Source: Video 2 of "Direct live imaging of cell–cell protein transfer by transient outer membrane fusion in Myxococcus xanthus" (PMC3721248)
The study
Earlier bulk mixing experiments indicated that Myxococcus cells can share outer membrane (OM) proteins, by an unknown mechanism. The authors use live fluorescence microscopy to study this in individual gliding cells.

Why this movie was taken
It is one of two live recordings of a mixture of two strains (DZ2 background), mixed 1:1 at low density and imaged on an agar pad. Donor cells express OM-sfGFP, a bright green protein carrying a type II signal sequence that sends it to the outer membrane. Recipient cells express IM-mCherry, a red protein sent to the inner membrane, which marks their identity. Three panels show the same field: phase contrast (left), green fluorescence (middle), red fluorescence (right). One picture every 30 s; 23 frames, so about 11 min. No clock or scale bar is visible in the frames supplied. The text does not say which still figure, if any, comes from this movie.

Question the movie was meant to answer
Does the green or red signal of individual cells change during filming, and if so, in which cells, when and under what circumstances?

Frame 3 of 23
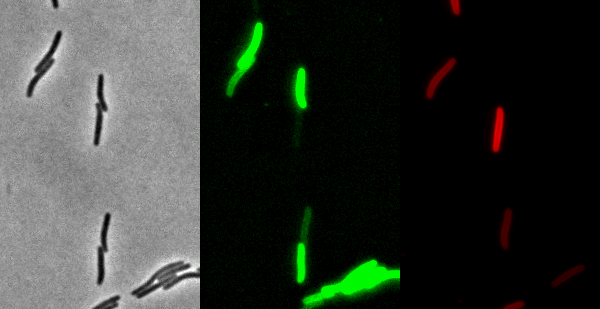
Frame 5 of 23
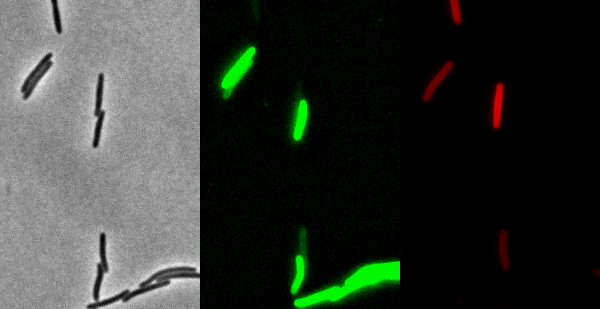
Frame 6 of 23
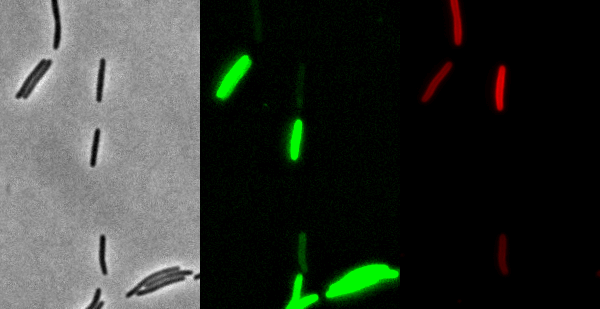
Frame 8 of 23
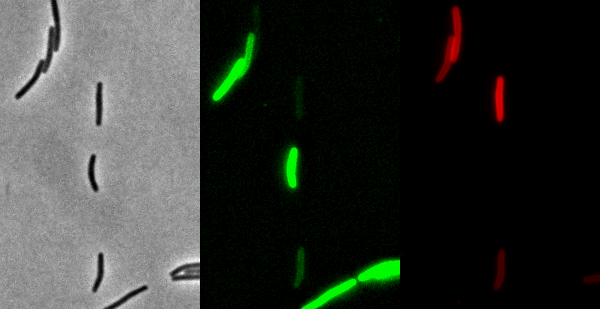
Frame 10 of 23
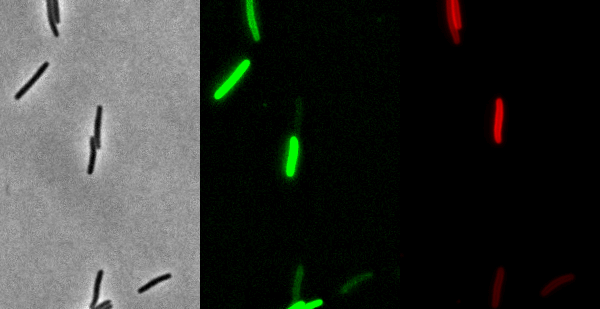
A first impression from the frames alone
Only the productive pass includes a stall at entry and exit, and its contact lasts longer. The notes call the two passes similar in length, but the sheets suggest a difference. In the first pass the cells touch in about three frames (3-5), then draw apart at almost full sliding speed. In the second they already touch pole to pole at frame 9, barely advance by frame 10, pass at 11-12, then separate slowly through 13 and the recipient bows at 13-14. Judged by eye, relative speed at exit is less than half that of the first pass. Only this pass raised recipient sfGFP. Inference: a transient adhesion or outer membrane connection may hold the poles, so that drag on gliding marks a productive contact. Chance slowing or a local surface obstacle could also do this, and there is only one pair.

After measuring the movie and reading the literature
Slow parting after transfer: one pair, cause untested
In one pair of bacteria that pass each other twice, the single pass that clearly transfers green protein also has two slow steps, but a neighbouring pair stalls in contact for as long with no lasting gain, so this movie cannot show that slowing marks transfer.

What cannot be tested comes first. There is one pair with one productive and one unproductive pass, no traA control among the movies, and no matched pair of passes in the five other movies. Any cause is therefore inference.

Seen: a bright donor and a strongly red recipient glide past each other twice. The recipient's green is about 19 before contact, 22 after the first pass and 49 after the second. The source paper already shows and states this: Figure 2-figure supplement 1D, transfer only at the second contact.

Also seen: the first step of parting is 12 px on the second pass against 33.5 px on the first, and entry on the second pass includes one slow step of 13 px. Contact is longer by 0.65 frame, less than the sampling interval. Thus the kinematic observation is partly right. It is overstated in two ways. By red tracking the recipient dips on entering both passes (7.7 and 6.3 px). Bowing is not tied to exit, since the donor bows before contact and the recipient still bends at frame 18.

One check went against my own reading. The donor is slow in 2 of 5 contact steps of the productive pass, but in 0 of 4 of the other pass and 0 of 9 isolated steps, and the recipient is slow in the same two intervals. Mechanical coupling predicts this. The comparison was chosen after seeing the data and is not decisive. Nor can I lean on the donor's restart after reversal, because green and phase tracks disagree about it.

Against coupling as the mark of transfer, a neighbouring pair in the same field touches in frames 2-5 and nearly stalls, as long as the productive contact, yet the dimmer cell's green is 49 before and 51-53 after. That cell was already green, so it is an imperfect control, but 1 of 1 such contacts shows no gain of the kind seen in the central recipient. The central recipient also stays slow as the gap widens to 73 px while the donor recovers, and no tube is visible at frame 14.

TraAB adhesion is established from overexpression, and tubes joining parting cells are in the paper, though sfGFP is not significantly exchanged through them. A brake is plausible but unproven. I put head-on contact and ordinary variation at about 60% and an adhesive junction at about 22%. I found no published comparison of parting speed with transfer in what I read; one pair does not make one.

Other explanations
1. TraA-type bond or OM junction brakes both cells (about 22%). For: paired slowing at first and last pole contact, donor slow only there; TraAB overexpression makes cells stick; tubes join some parting cells. Against: stalled neighbour without gain; no tube in the frame 14 gap (a faint one could be missed, and frame 13 is masked by glow); recipient slowing outlasts contact.
2. Longer contact alone gives more transfer (about 10%). For: 0.65 frame more contact. Against: 25% more contact for a roughly nine-fold larger gain; neighbour without gain.
3. Local slime or surface obstacle (about 8%). The recipient's track bends there; not separable from the best reading, and does not readily explain the donor's simultaneous slowing.
Artefact: glow cannot explain the gain, which persists at gaps over 40 px. Bright donors are saturated, so donor loss cannot be read.

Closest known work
PMC3721248 (opened) is nearest: same encounter, second-contact transfer reported; left over is only the relative-speed measurement in one pair.
PMC3325183 (passages opened): TraAB needed in both cells, overexpression causes end-to-end and side-by-side adhesion; no speed comparison in passages read.
PMC8651087 (passages opened): adhesion prolongs contacts and suppresses reversals under overexpression; not cargo gain per contact.
PMC12045341 (passages opened): single-particle OM exchange; no gliding drag in passages read.
PMC4550276 (abstract only): mechanical alignment.

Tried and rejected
Red/green tracking for contact timing: offset from phase by up to about 13 px, so phase preferred. 'Donor had just restarted after reversal' (my earlier reading): green and phase tracks disagree, withdrawn as firm support. Tube search: none at frame 14, frame 13 unreadable. Pass 1 gain of about 3: too small. Frames 18-23 with the lower cell: overlap contaminates green. Top-left cells leave and re-enter the field: not scored.

